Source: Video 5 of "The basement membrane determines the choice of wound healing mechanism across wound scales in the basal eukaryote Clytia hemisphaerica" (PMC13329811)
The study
The authors wound the single layer of large, flat epithelial cells (about 50 µm across) on the top of the bell of the live, transparent Clytia medusa. They make wounds of several types and sizes, film them, and use inhibitors to test what the actin cytoskeleton does in them.

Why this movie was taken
It is part of the inhibitor tests on micro-wounds, which are small holes passing right through single cells or gaps between neighbouring cells, made by pressing gently on the animal with a coverslip. Before wounding, the medusa was kept for 20 min in a high concentration (about 24 nM) of latrunculin A, which sequesters G-actin and so inhibits new actin polymerization. Single-panel, greyscale DIC, no fluorescent marker. One frame every 5 s, 127 frames, so about 10.5 min if all are consecutive; no clock or scale bar is printed. The authors registered their time-lapse frames, so black borders and shifts of the field can come from alignment.

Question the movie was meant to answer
Under this treatment, what happens over time to the wounds within and between cells, and to the cell edges around them?

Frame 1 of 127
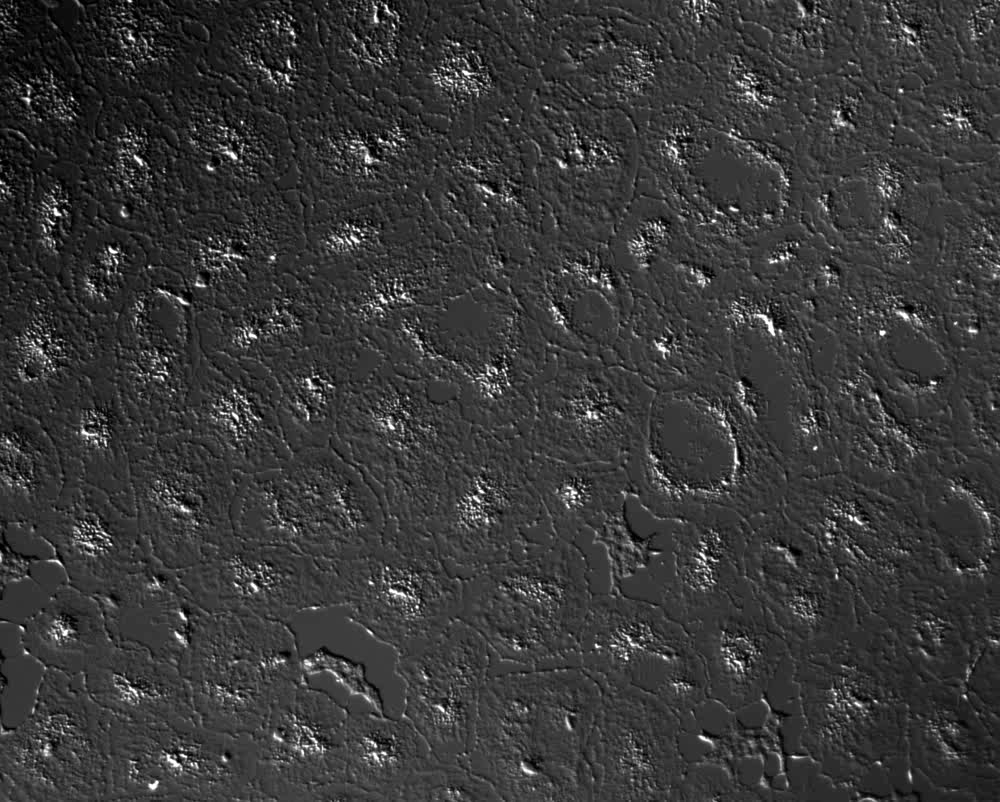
The medusa's upper bell surface is covered by one layer of large, thin epithelial cells lying on a basement membrane over the transparent jelly (mesoglea). The refractile granules clustered in each cell probably mark the thicker cytoplasm around the nucleus, while the cell spreads out into thin margins that meet its neighbours along fine borders. In untreated Clytia epithelium, cells bordering a gap crawl over the basement membrane with lamellipodia until the fronts meet, and contraction of actomyosin cables then draws the seam tight, or closes the wound by itself where the membrane is torn (PMC5735930). Latrunculin A, by sequestering G-actin, should starve the new polymerization that lamellipodia need, and at a high dose may also leave too little actin for a contractile ring. The movie tests whether holes can close, or cell edges even hold their position, under that shortage.

The layer is already damaged but mostly continuous. Several cells appear perforated by smooth, rounded holes ringed by granular cytoplasm, although the fainter patches could be very thin cytoplasm rather than true holes. Elsewhere, neighbouring cells have separated, leaving angular, featureless gaps that are probably bare matrix. Some gaps surround shrunken granular remnants, probably damaged or retracted cells. The gap margins are sharp, with no obvious broad lamellipodia, but a single frame cannot show whether these edges are advancing, stationary or retracting, nor whether pressure or the drug opened each gap.

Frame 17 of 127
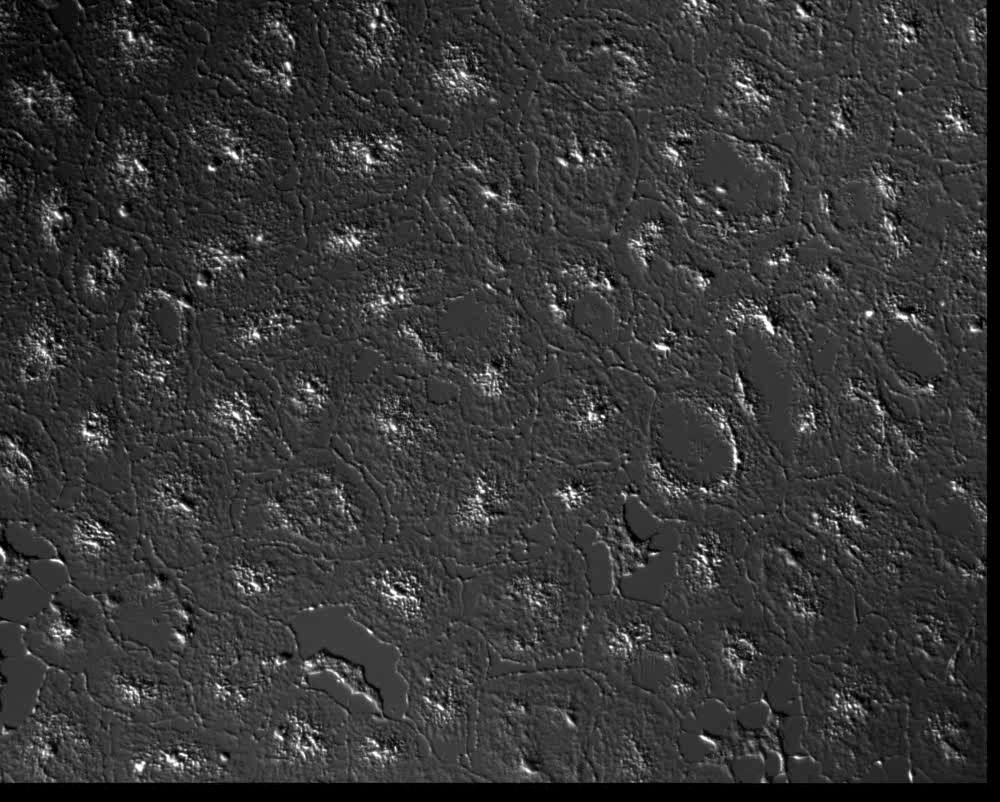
The epithelium is largely holding its shape: over about 80 s, most wounds neither close nor widen clearly. The large oval hole ringed by granules keeps its outline, and the angular gap around the shrunken remnant keeps its corners and sharp margins, with no broad lamellipodia crossing the exposed matrix. That is what a shortage of polymerizable actin would predict; untreated Clytia sheets can seal most holes and gaps of this kind in about two minutes, so some advance should already be visible here if the edges could crawl. The lack of obvious gaping suggests that remaining adhesions, or filaments that survive the drug, still resist tension in the sheet.

The perforated cells are equally inactive. In the upper oval wound the smooth floor stays the same size; the bright specks crossing it travel with the image border, so they are debris outside the sheet and not cytoplasm creeping into the hole. Only the granular rim on one side of that hole looks somewhat thicker, possibly because cytoplasm is loosening there.

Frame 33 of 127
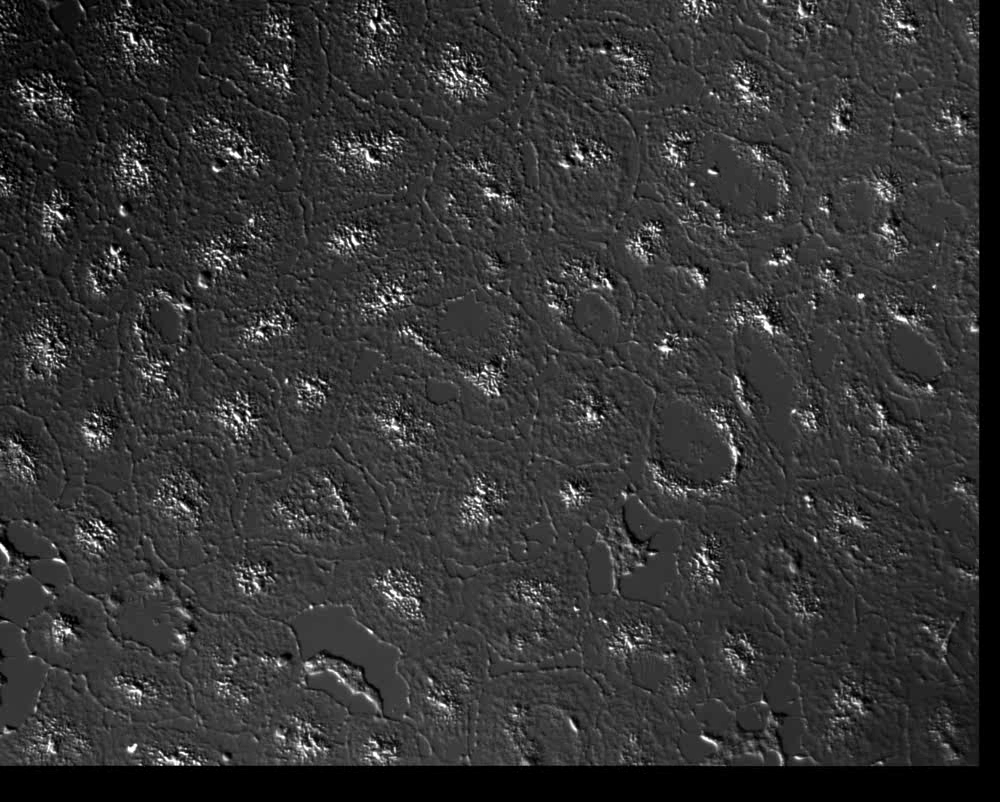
The damaged epithelium stays near a standstill: over another 80 s or so, wounds within and between cells neither close nor clearly widen. The gap around the shrunken remnant keeps its angular corners, with no lamellipodium spreading from its free edge. Continued immobility fits a shortage of polymerizable actin, while intact neighbouring borders suggest that adhesions and perhaps surviving filaments still carry the sheet's load.

The first slow changes are in the rims of the perforated cells. In the upper oval wound, and less clearly in the large granule-ringed oval, the granular cytoplasm on one side bulges a little into the hole, so the rim is less evenly curved. No flat sheet runs ahead of the granules and the opposite rim does not answer, so this looks like soft cytoplasm slumping rather than a lamellipodium or a contracting ring.

In a cell near the right-hand oval wound, granules lined up in streaks become more clumped. The cell may be relaxing small surface folds, but granules look clearer throughout the sheet, so a focus change could also explain this.

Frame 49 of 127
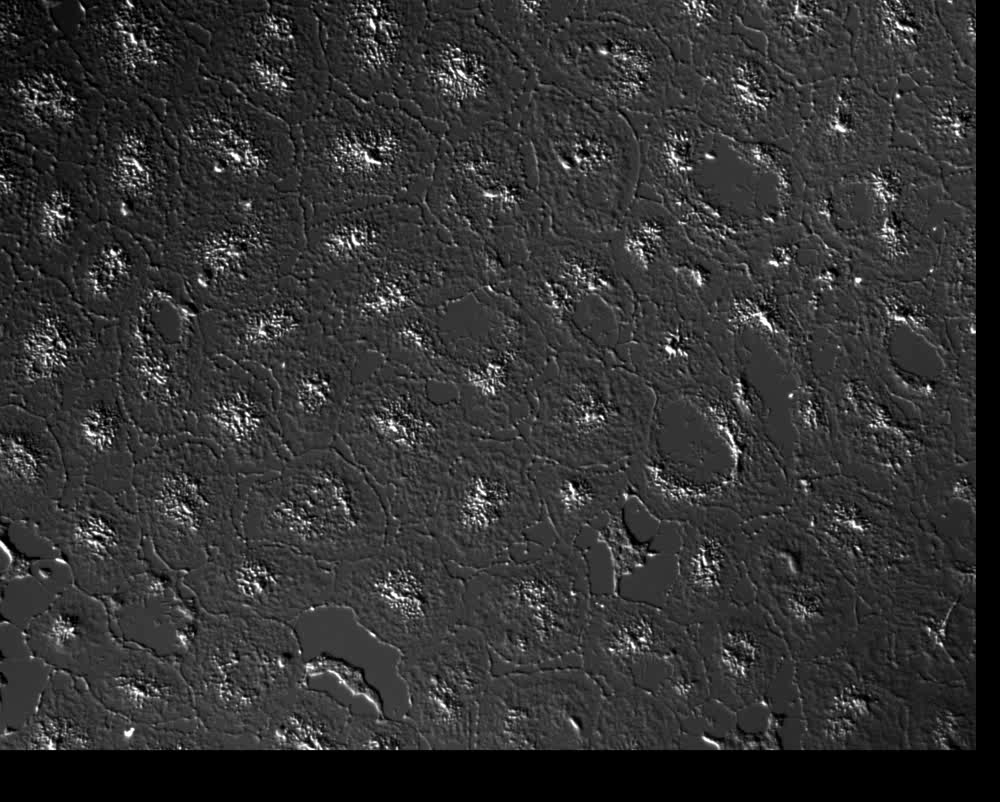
The wounds still fail to close four minutes into the movie, and some perforated cells are now losing ground. Cells bordering the crescent gap have not spread over the exposed matrix, and the sheet has not torn further. In the upper oval wound, though, the thin granular fringe along one side clears away while the granule mass on the other side still bulges in, so the hole turns kidney-shaped and its clear floor begins to grow. Cytoplasm without a firm cortical network could thin and withdraw like this, though debris leaving the hole adds a little to the apparent gain.

Beside the smaller round hole, the border with the neighbouring cell has become a distinct line with a small smooth pocket behind it. The two margins may be parting there, or focus may reveal a pocket that was already present.

No lamellipodium appears at any margin. Untreated edges would have crawled and mostly sealed by this time, so the failure strengthens the case that actin assembly is limiting.

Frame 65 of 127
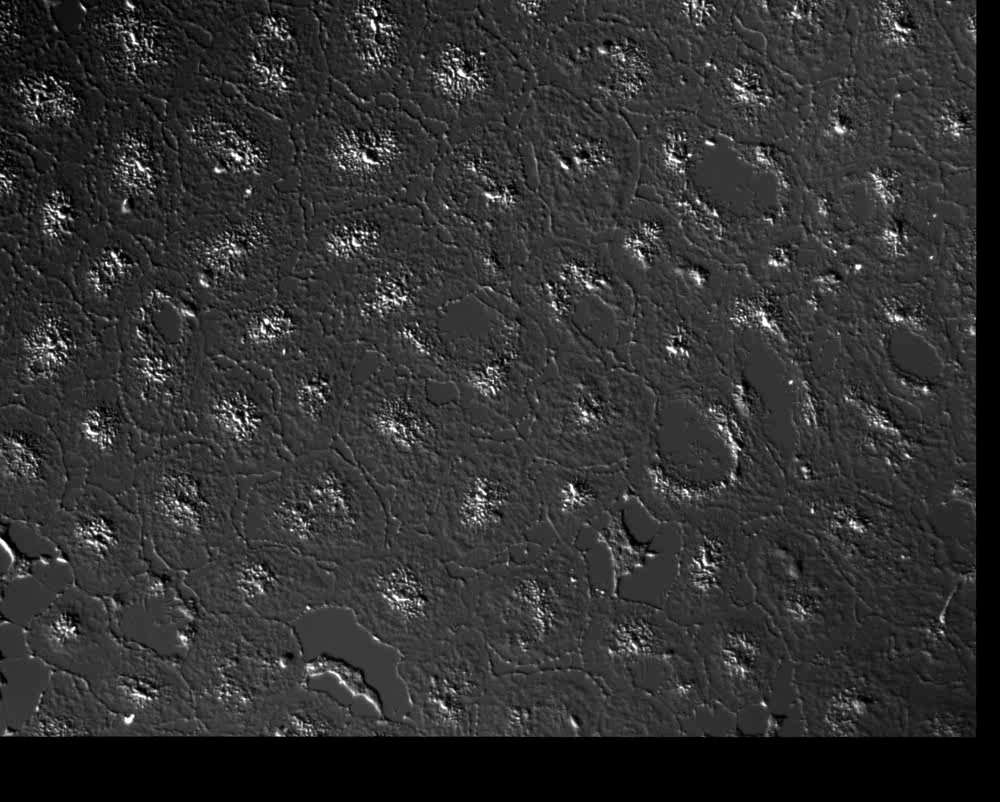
The wounded epithelium still closes nothing a little over five minutes into the movie, and the upper oval wound keeps clearing along its rim, so its smooth floor is visibly larger than four minutes earlier. The crescent gap beside the shrunken remnant and the broken gap around the other remnant keep their corners. The ragged hole in a lower cell keeps its finger-like inner fringe, which neither extends across nor withdraws, so these fingers are probably static strands of cytoplasm rather than active protrusions. Cells bordering gaps therefore hold still while some perforated cells yield, perhaps because a perforated cell must hold its rim without a neighbour. Blocked actin assembly remains the simplest explanation, though damaged cells could look similar.

Beside the elongated wound, granules that lay in a loose patch are now drawn out in a line along its margin, and that margin is slightly farther from the opposite side. The rim cytoplasm may be gathering as the edge gives way. Inside intact cells the granules shift their grouping slightly while the borders stay put.

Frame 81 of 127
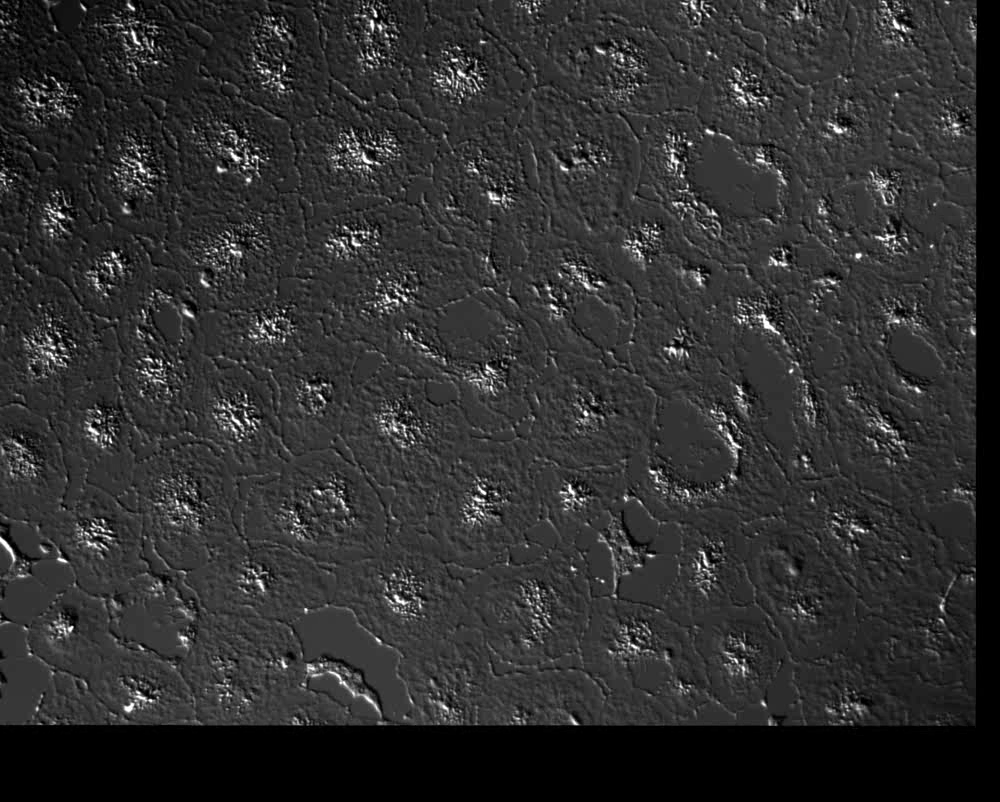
The sheet still closes none of its wounds, now almost seven minutes in. The crescent gap beside the shrunken remnant and the large granule-ringed hole are still open with much the same margins, and no lamellipodium crosses the exposed matrix. The upper oval has reached a clear floor about a third larger than early on, a little of that from debris leaving it, and the elongated wound is slightly wider, so perforated cells are giving way locally while junctions hold the rest of the sheet.

Smooth patches also stand out better at thin parts of cells, notably below the central hole. These may be cytoplasm thinning locally, but focus could reveal patches that were already there, so I would not call them new holes. Granule clusters shift their texture without clearly spreading; in an intact cell between the central and large holes the cluster is smaller than at the start, as if that cytoplasm were flattening or its granules gathering. The bright clump near the lower-left granules moves with the image border, so it is debris, not cell contents.

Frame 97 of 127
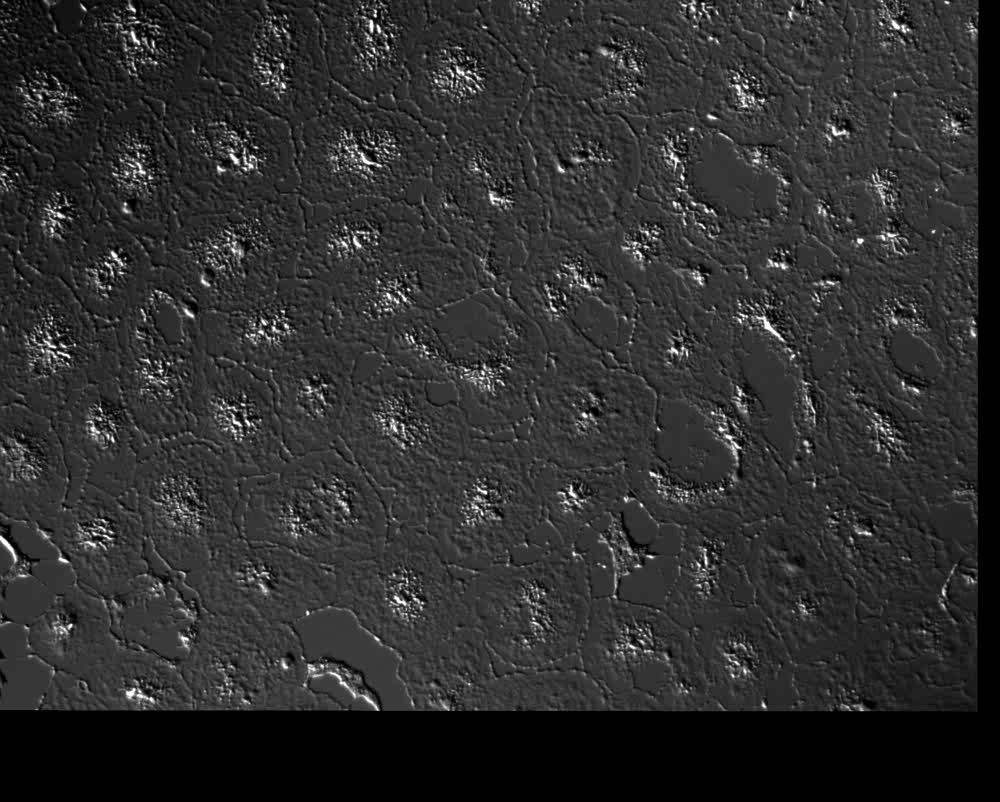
The wounded sheet still closes none of its gaps at about eight minutes, and a new opening is now convincing where neighbouring cells meet. Between the upper oval and the right-hand oval wound, a corner that was a blurred smooth patch becomes a sharply bounded, angular gap. In cultured MDCK epithelium, blocking Arp2/3-driven actin assembly leaves spaces between neighbours (PMC10173786), so these thin contacts may likewise need actin turnover; sharper focus probably adds to the effect.

The existing wounds move in different directions, none of them towards sealing. The smooth area in the central perforated cell reaches its upper border and becomes more angular there, while the oval wound near the right side loses roughly a fifth of its clear floor as its granular rim settles inward, with no lamellipodium and no even, ring-like narrowing. A smooth patch at another junction narrows to a slit. Such unmatched shifts look like weakly supported margins sagging and thinning. The crescent gap keeps its width and corners beside the shrunken remnant.

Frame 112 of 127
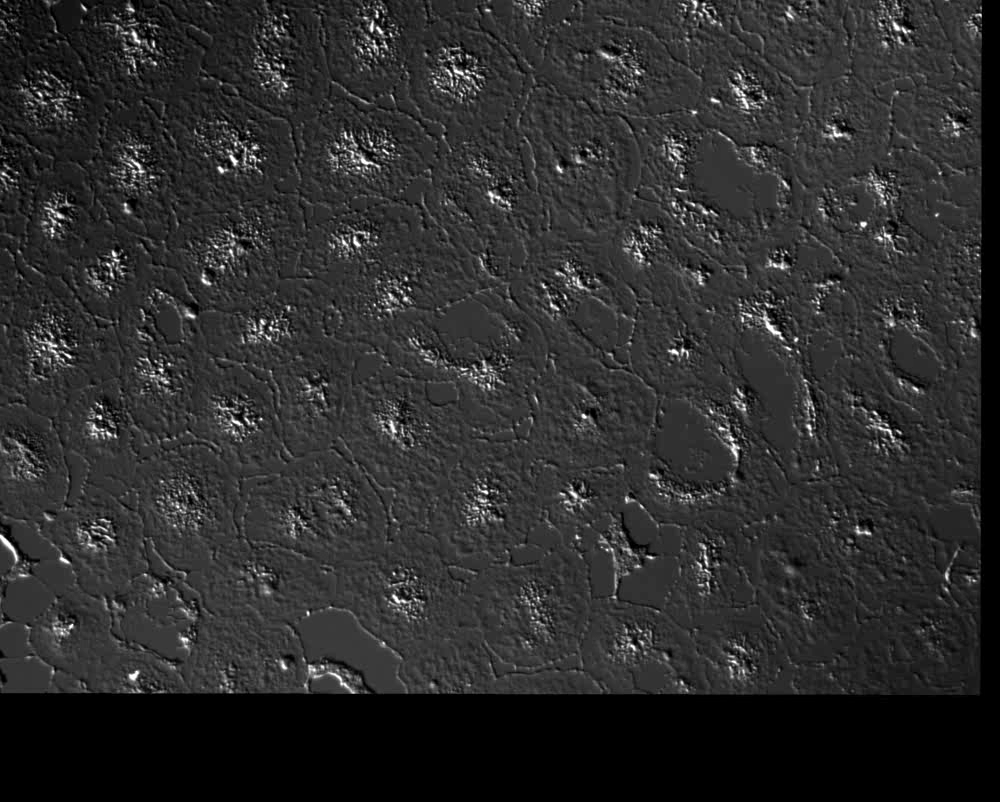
The epithelium still repairs nothing at just over nine minutes: bordering cells have not spread over the exposed matrix. The visible part of the crescent gap keeps its width and corners, and the ragged hole in the lower cell keeps its inner fringe. Holes within cells and gaps between cells therefore both stay open. Clytia micro-wounds can be closed by contraction of an actin ring even when a low latrunculin dose has removed lamellipodia, so failure of both kinds here suggests that ring contraction is lost too.

Small openings at thin margins go on changing. Beside the smaller round hole, the pocket against the neighbouring cell extends along the border, leaving only a thin strand between pocket and hole. The paired border lines around a large intact cell have not moved apart; these could be overlapping margins or narrow slits, but they are stable. In the intact cell between the central and large holes, the granules have shrunk to a few coarse clumps, perhaps as its cytoplasm flattens, though focus could contribute.

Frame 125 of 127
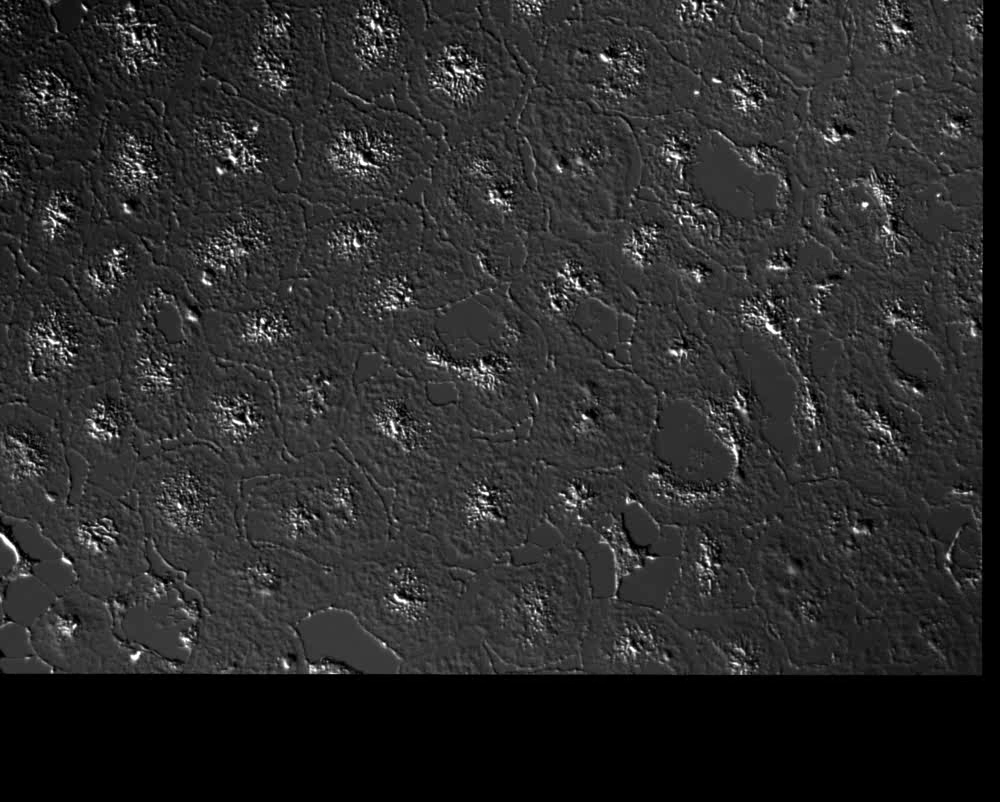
The wounded epithelium still fails to close nearly to the end of the movie, at about 10 min 20 s. The large granule-ringed hole, the elongated wound beside it and the smaller holes within cells are all open, and no lamellipodium crosses the matrix. The crescent gap is progressively cut off by the image border, so its smaller visible area is not closure.

The remaining changes are small and local. Beside the broken gap's granular remnant, the pockets neither lengthen nor widen, so this gap between cells is stable. The strand between the smaller round hole and its neighbouring pocket is still thin but has not broken, and the corner gap near the upper oval stays open with sharp edges. The paired borders around the large intact cell have not separated.

The perforated and separated margins thus hold or yield slightly without advancing. This is consistent with repair needing actin assembly, while junctions, matrix attachment or surviving filaments probably hold most edges.

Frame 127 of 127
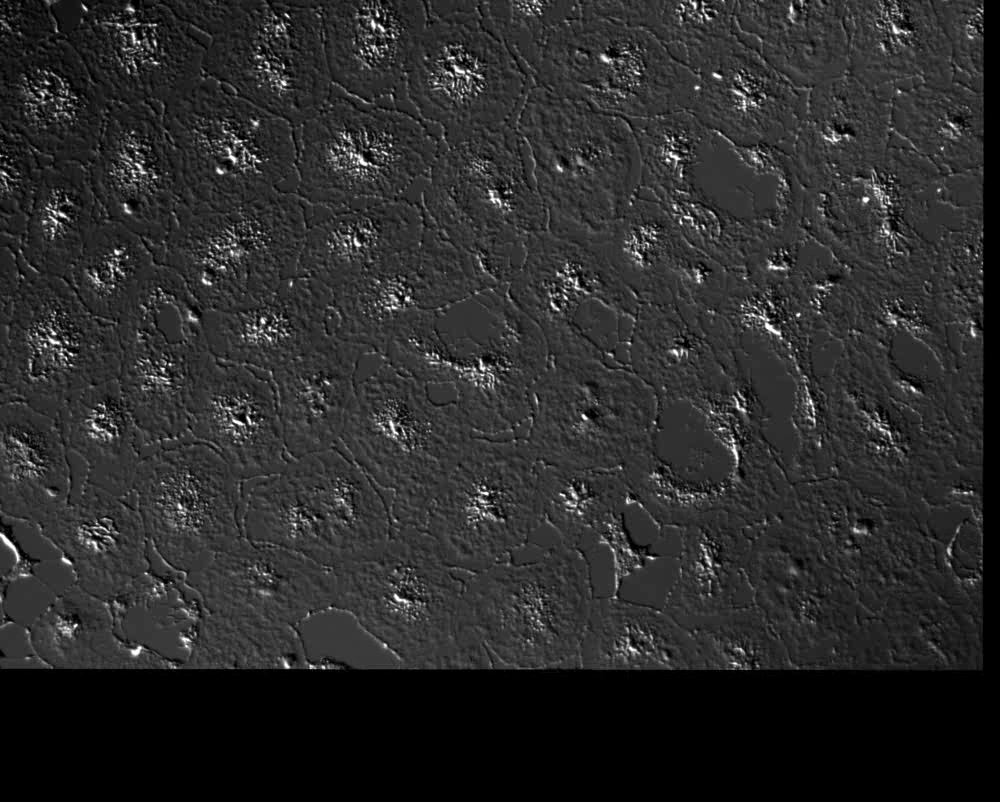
The epithelium ends the movie still unable to close its wounds: over these last 10 s no bordering cell advances over the matrix or visibly withdraws. The large granule-ringed hole, the elongated wound beside it and the ragged hole with its inner fringe stay open with unchanged margins, and the paired borders around the large intact cell stay the same distance apart.

Over about 10.5 min, then, wounds within and between cells fail to close. The gaps around the remnants keep their size, while some margins lose ground slowly: the upper oval wound clears by about a third and the elongated wound by roughly an eighth, and a corner between cells opens. One oval wound narrows somewhat, without sealing. Sequestered G-actin probably leaves these cells unable to build lamellipodia or an effective contractile ring, while junctions, matrix attachment or longer-lived filaments keep most of the sheet in place. Drug washout would be needed to separate this from general damage to the cells.

